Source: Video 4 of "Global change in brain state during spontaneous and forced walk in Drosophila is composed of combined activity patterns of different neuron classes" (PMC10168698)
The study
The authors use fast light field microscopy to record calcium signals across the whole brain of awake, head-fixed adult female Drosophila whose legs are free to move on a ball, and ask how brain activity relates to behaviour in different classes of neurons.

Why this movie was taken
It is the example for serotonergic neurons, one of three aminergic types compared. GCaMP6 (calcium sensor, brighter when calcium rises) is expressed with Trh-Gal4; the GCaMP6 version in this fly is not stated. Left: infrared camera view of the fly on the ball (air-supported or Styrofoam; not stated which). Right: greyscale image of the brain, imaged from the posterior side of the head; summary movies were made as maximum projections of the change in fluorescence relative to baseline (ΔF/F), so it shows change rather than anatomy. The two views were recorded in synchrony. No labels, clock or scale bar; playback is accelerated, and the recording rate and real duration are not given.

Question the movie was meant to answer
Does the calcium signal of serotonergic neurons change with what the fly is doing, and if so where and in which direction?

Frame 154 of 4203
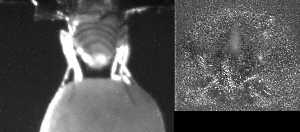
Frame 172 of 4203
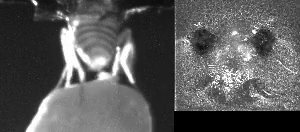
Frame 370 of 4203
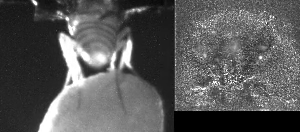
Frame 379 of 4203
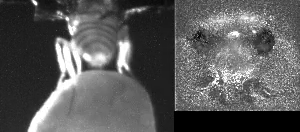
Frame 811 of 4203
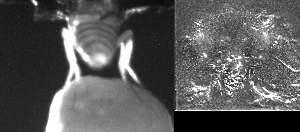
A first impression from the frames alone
Serotonergic arbors in one bilateral region lose calcium with nearly every leg movement while central and ventral arbors usually gain it. Frames show: both round regions go below baseline as stance and ball change (172, 379, 838, 1798, 2157, 2277, 2620, 3673, 3715), and recover or overshoot in holds (120, 240, 719, 1199, 1319, 2996). My notes count a fall at all 18 onsets that followed a quieter period. Established: GCaMP6 falls when calcium falls. Inference: the arbors carry tonic calcium at rest that movement-linked inhibition removes. If the projection is a plain maximum over depth, a filled dark region needs a fall through nearly the whole depth, so the loss is probably substantial and smaller losses elsewhere may be hidden. A filled, matched shape that persists when displacement lines are weak argues against brain shift.

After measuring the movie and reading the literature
Paired serotonin-cell regions dim when the fly moves
In one fly whose serotonin-producing neurons report calcium, two matching round regions at the sides of the brain dimmed at 23 of 24 starts of leg movement, which is the main serotonin result that the source paper already states and plots.

When this fly is still, two round territories at the sides of its central brain glow; when it moves, both go dark together. The pair falls at 23 of 24 movement onsets that follow a quiet interval; looser thresholds give 21/24 and 23/27. It rises again at 17 of 19 offsets, and only 1 of 103 sustained-quiet frames is dark. Left and right agree (r=0.81) and run opposite to leg motion (rho -0.65 and -0.56), far outside a shift null. At the same onsets the ventral brain rises in 23 of 24, while central and superior regions change little.

Several tests could not be run: no calcium-insensitive control, no second Trh movie, no unprojected volume. Displacement lines strengthen with movement. Controlling for border and line measures leaves a partial correlation of -0.61, but among frames with little line contrast it weakens to -0.36, and two dips (1041, 2729) spread beyond the discs. A small decline precedes 16 of 24 onsets, mostly within the range of quiet drift. Against a general artefact, roughly corresponding regions rise in the dopaminergic and octopaminergic movies.

What is seen is a movement-locked fall in displayed fluorescence change in one fly. That it reflects calcium, inhibition, or tonic activity at rest is inference, supported by the paper's six flies. The baseline was the signal averaged over 4000 time points, so 'below baseline' means below a mean that includes movement, and the bright 'overshoot' at rest is partly defined by it. The maximum projection cannot tell how large the loss is.

None of this is new. The abstract says that serotonergic neurons were inhibited during walk. The Results name the AVLP as the strongest, negative, serotonergic correlation; Figure 3 maps and plots it with ventral regions positive. Figure 4 isolates a negative 'AVLPshell' component, and Figure 6 with its supplements shows the fall at walk onset. Forced walking gives the same sign (Figure 7 itself plots only R2). The Discussion links it to behavioural inhibition and leg input to the AVLP.

One detail goes beyond the text I read. At the two onsets where legs moved but the ball hardly did, the regions darkened clearly once (3961) and barely once (3753). Near the end, one fall began before strong leg motion, and the signal once rose during it. Whether the fall follows leg movement in general is therefore an open lead, not a finding. The reader's observation is real, its direction was read correctly, and it is already the paper's own result.

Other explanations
1. Brain displacement at movement (about 4% as main cause). For: line artefacts rise with movement; rho weakens to -0.36 in low line contrast; no calcium-insensitive control found in the passages read. Against: partial rho -0.61, low-border tertile -0.70; volumes motion-corrected; 2 of 2 aminergic movies rise.
2. Display or normalisation (about 3% as cause of the fall; likely for the 'overshoot' label). Against: the paper's regional and component regressions are also negative.
3. Walk only rather than any leg movement (not decided). For: the strong counts come from onsets with ball movement (20/21 to 24/28). Against: 2 of 2 leg-only onsets fall, but only one clearly; slight stepping or ball contact cannot be excluded.

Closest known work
PMC10168698 (opened; source) is the nearest: same region, sign, driver and onset timing. What is left is only whether non-walking leg movement also lowers the signal.
PMC6395010 (opened at passages): TH and TH/DDC activity rises with walk; no Trh-only AVLP fall in passages read.
PMC9840979 (opened at passages): activating serotonergic cells lowers speed and activity; compatible in direction, no brain calcium recording of the AVLP in passages read.
PMC5030083 (opened at passages): odours inhibit a serotonergic antennal-lobe neuron; another cell and stimulus.
Howard et al. 2019 is cited by the source for serotonin in the VNC; not opened.

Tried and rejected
- Repeated frames: none.
- Global brightness: corner stays about 76-90 and moves the opposite way.
- Displacement: proxies do not remove the effect, though low line contrast weakens it to -0.36.
- Fall common to the technique: lateral regions rise in TH/DDC and Tdc2 movies.
- Spontaneous dips without movement: 1 of 103 quiet frames below 80.
- Any-leg-movement claim: narrowed, because strict leg-only onsets number 2. In the leg-only window the signal also fell from 186 to 124 (4121-4137) before strong leg motion at 4145, and rose at 4057-4065 while legs moved.
- Rebound after walking: 159 at 80-120 frames after ball movement, 105 by 400-800; long rests come mainly from one hold, so drift cannot be separated.
- A check was a syntax error, rerun as a check. ROIs in other movies were placed by eye.

